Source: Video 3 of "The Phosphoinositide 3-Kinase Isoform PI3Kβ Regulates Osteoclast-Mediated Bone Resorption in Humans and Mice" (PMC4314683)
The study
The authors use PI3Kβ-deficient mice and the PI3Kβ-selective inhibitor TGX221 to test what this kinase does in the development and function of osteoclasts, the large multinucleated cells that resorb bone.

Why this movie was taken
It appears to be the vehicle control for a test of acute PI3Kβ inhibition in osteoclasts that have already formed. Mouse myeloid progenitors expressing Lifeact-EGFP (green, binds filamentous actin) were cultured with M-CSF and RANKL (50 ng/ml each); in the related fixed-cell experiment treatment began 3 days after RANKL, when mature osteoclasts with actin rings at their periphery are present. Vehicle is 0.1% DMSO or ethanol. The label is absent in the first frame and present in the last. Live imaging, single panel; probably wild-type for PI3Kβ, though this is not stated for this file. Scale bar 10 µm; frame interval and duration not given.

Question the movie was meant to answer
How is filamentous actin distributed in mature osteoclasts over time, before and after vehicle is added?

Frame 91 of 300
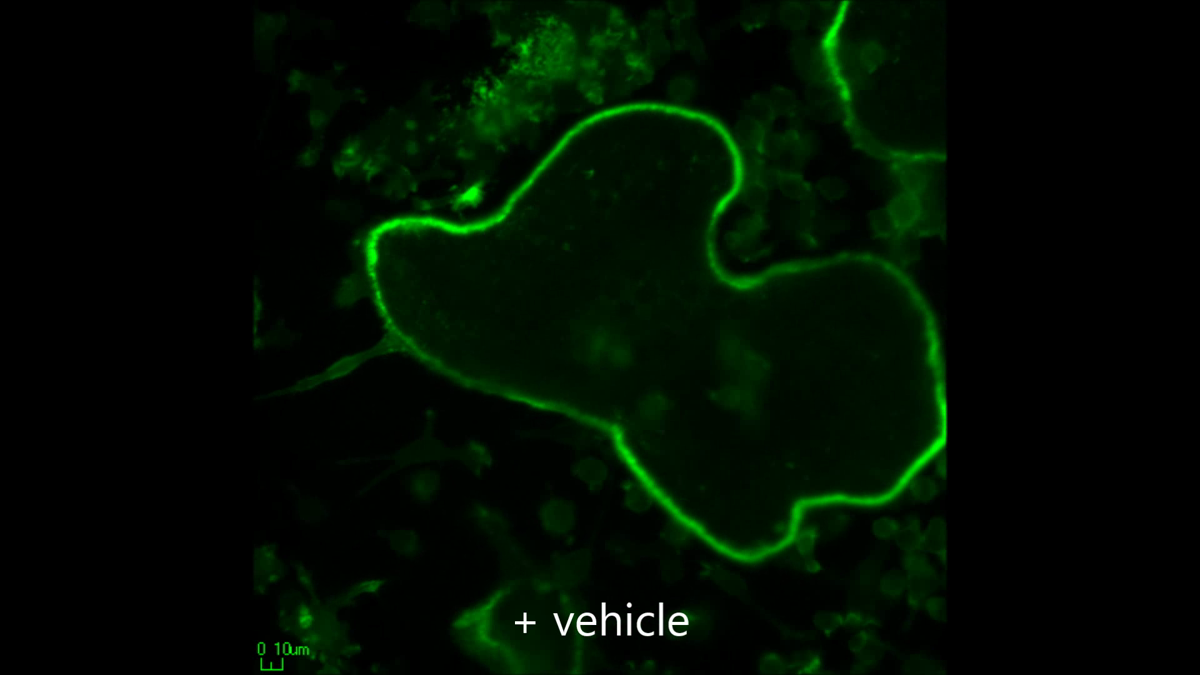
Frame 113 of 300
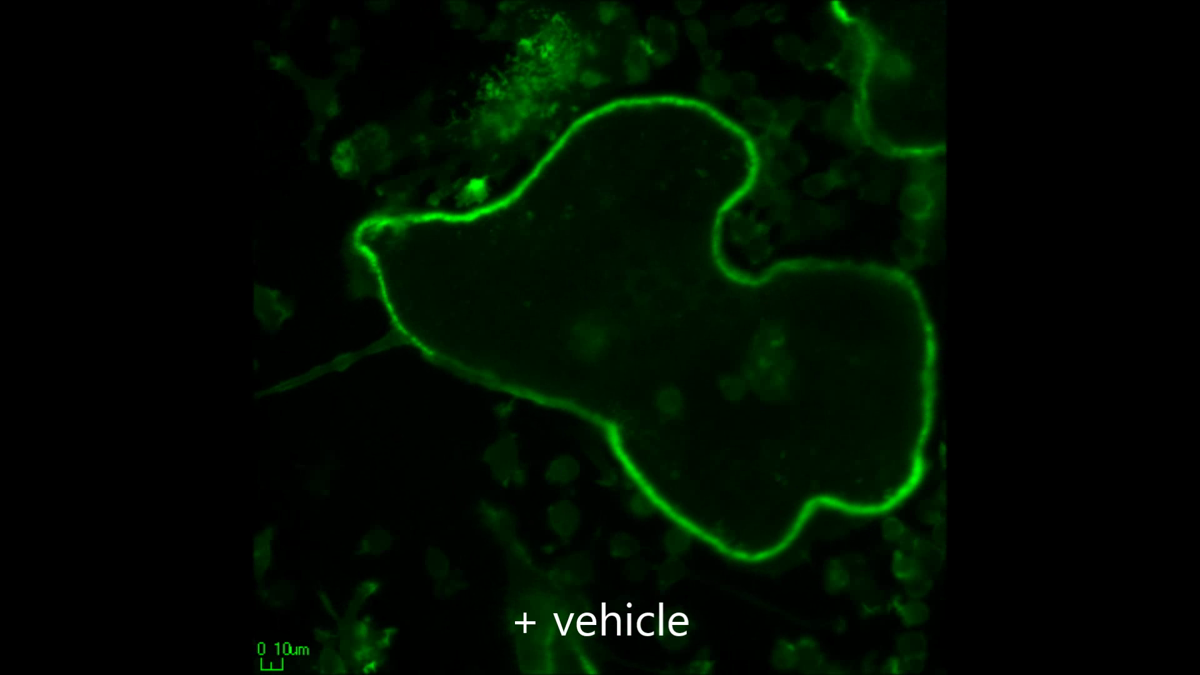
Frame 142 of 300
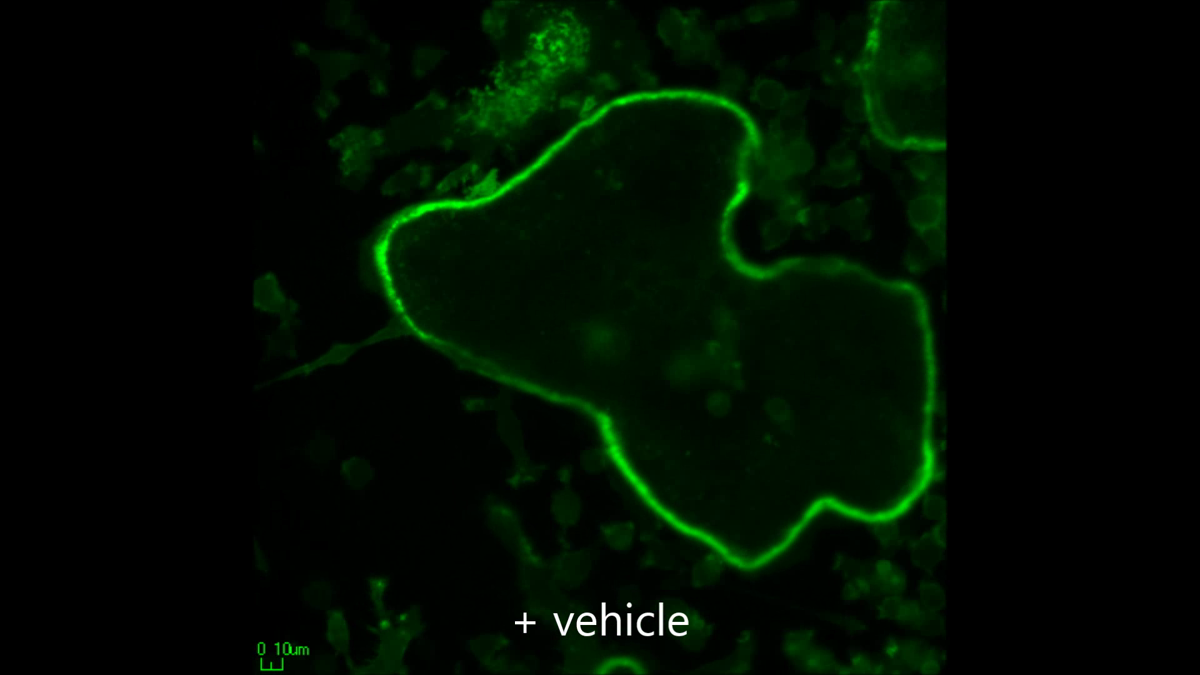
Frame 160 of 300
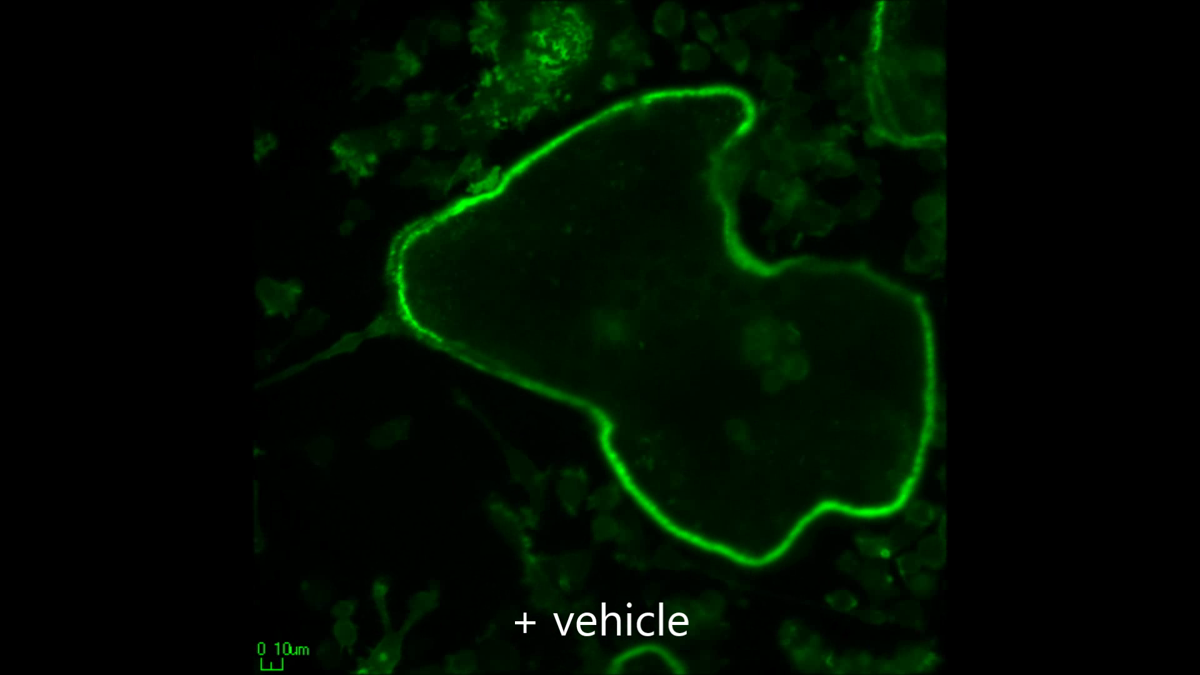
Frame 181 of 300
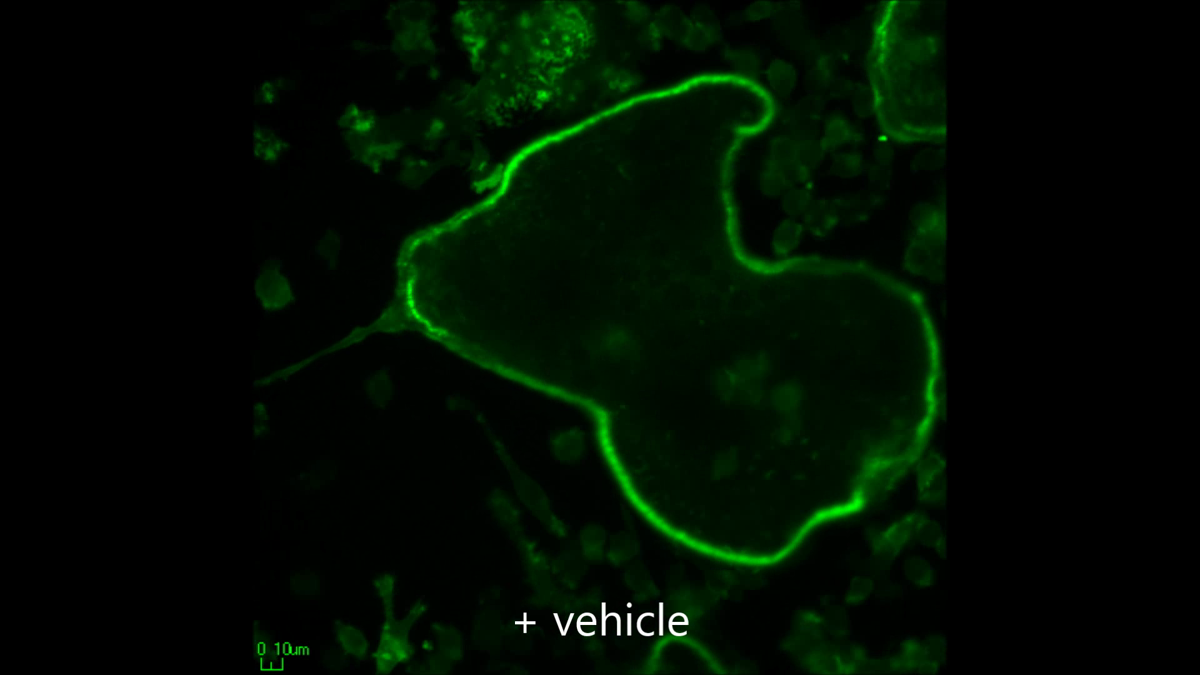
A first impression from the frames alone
A second actin track appears where a flattened precursor loses its outline: possible fusion followed by belt relocation. Seen: a dim small cell lies as a rim outside the left end at about frames 113-146. By frames 154-160 its separate outline is lost. A beaded outer actin track then lies just outside the original bright belt, giving two roughly parallel tracks until about frame 181. Known: osteoclasts grow by fusing with precursors, and podosomes form near the cell edge. Inference: the precursor may have fused, moving the cell edge outward, so a new belt formed at the new edge while the old one persisted for a while. That would show how a belt accommodates added membrane. The alternatives are podosomes left behind by a retreating belt, the precursor slipping under the osteoclast, or the precursor's own actin.

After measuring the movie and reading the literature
Second actin line appears while cell edge retreats
At one end of one osteoclast a second line of actin appears while the cell edge is pulling inward, so a small cell fusing and pushing the edge outward does not explain it, although what became of that small cell is unknown.

Osteoclasts on flat surfaces carry a belt of actin-rich adhesions just inside their edge and grow by fusing with smaller cells. The first reader saw a dim small cell lose its outline at the left end of a large osteoclast while a second beaded actin line appeared, and proposed fusion that moved the edge outward, with a new belt forming there.

What cannot be shown comes first. One actin marker in one plane cannot test membrane gain, content mixing or the identity of the beads. A test I had relied on, that the outer line sits on ground the belt had held, is void: random positions outside a retreating belt pass it every time.

What is seen is one event in one cell. The fan-shaped dim cell is clear until frame 152 and gone by 166. An outer line is found on none of 66 rays at 130-148, then on 9 to 28 at 152-169, about 4-5 um outside the belt. Drift does not explain it.

The proposed cause fails on two measurements. The edge only retreats: mean radius 139 to 88 px and sector area 9,476 to 5,403 px2 over frames 126-184, with no step up. And the line begins on the upper rays (21 of 21 at frame 155), while the rays where the fan was widest show 0 of 23. The outer line travels with the edge (-2.71 against -2.72 px per image), so it is a row near the edge rather than fixed remnants.

Double lines also occur where no absorbed cell is seen: in one neighbouring osteoclast, in up to 26 of 26 rows, and again at this end from frame 187. In the drug-treated cell of sd4 an outer row is visible while the belt pulls inward, though my automatic count there is weak. No second vehicle movie exists, and sd1 and sd2 are too coarse.

The best reading is that the belt region of a retreating edge separates into a main belt and a weaker outer row. Doubling is commoner on strongly retreating rays (137 of 246) than on advancing ones (30 of 473), but these rays are not independent. Retreat is not enough: at 101-148 only about 1.3% of 159 retreating rays were double. The trigger is unknown, and since the onset coincides with loss of the small cell, a contribution from it cannot be excluded. Whether that cell fused, withdrew or slid beneath cannot be told.

The paper's searched text and Figures 2, 4, 5 and 6 do not show it. Belt turnover at its rims and spontaneous displacement are published, so this is a small variant of known behaviour.

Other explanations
1. Fusion moves the edge outward and a new belt forms at the new edge (first reader): about 6%. For: timing, and retreat before 148 gave almost no doubling. Against: no outward edge movement or area step; the track starts away from the widest part of the fan; doubling occurs at the neighbour, where no absorbed cell is seen.
2. Fusion occurred but did not move the edge outward, and it, or the pull of the small cell, helped trigger the split: about 12%. For: the onset coincides with loss of the fan. Against: 1 event only; no mixing step, since interior grey rises gradually from 17 (152) to about 40 (191); later and neighbouring doubling lacks a visible partner.
3. Outer track is the small cell's own actin: about 7%. For: both lie outside the belt, and the thin dim rim reaches the upper rays. Against: onset place and recurrence elsewhere.
4. Podosomes left fixed on the ground by the retreating belt: about 3%. For: at first the track matches belt positions of 2-3 images earlier. Against: that match is uninformative (null 100%), and the track moves with the edge. At 187-200 it moves at -1.49 px per image with the edge nearly still (-0.21), so it is fixed there neither.
5. Focus, drift or encoding: about 2%. Against: stable field, beads persist over several images.
Separate question, fate of the small cell (fused, withdrawn, hidden underneath, or actually osteoclast lamella): cannot tell; it is never seen leaving.

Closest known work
PMC3230604 (opened), nearest: sealing-zone/belt rings move by forming podosomes at one rim and losing them at the other, and stop at the cell edge. Same: belt moves by podosome turnover at its rims. Differs: outward expansion; no split into two actin lines during retreat in the passages read. What is left as new is only that an inward-moving belt can show a weaker outer row near the edge.
PMC8639228 (opened): LifeAct belts of control osteoclasts shift within minutes (69.56% median overlap at 3 min). Same: spontaneous displacement. Differs: no double line reported in the passages read.
PMC1779809 (opened): belt dynamics, with inner and outer paxillin bands. Differs: double adhesion bands around one actin belt.
PMC5550915 and PMC7554939 (opened): actin structures at fusion contacts (zipper-like structure, phagocytic cup). Differs: contact structures before fusion.
PMC5979552 and PMC5070766 (opened): general belt dynamics and disassembly.

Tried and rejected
1. Earlier-belt-territory test (114 of 145 with history from frame 119; a check: 117 of 117 with history from frame 51): withdrawn as evidence, because random positions also score 100%.
2. Closed-belt filling to measure area failed in most images; sector area was used instead.
3. The outside-belt zone area in a check includes belt halo and the second track, so it cannot time loss of the fan.
4. Interior brightening as a sign of content mixing: gradual and continuing, so not diagnostic.
5. The first sd4 crops missed the cell edge and were redone. The sd4 count is weak: automatic doubling rises only to 8-22%, much of the change is a wide diffuse zone the detector is not built for, and the field is partly cropped.
6. Retreat as a sufficient cause: rejected by frames 101-148.

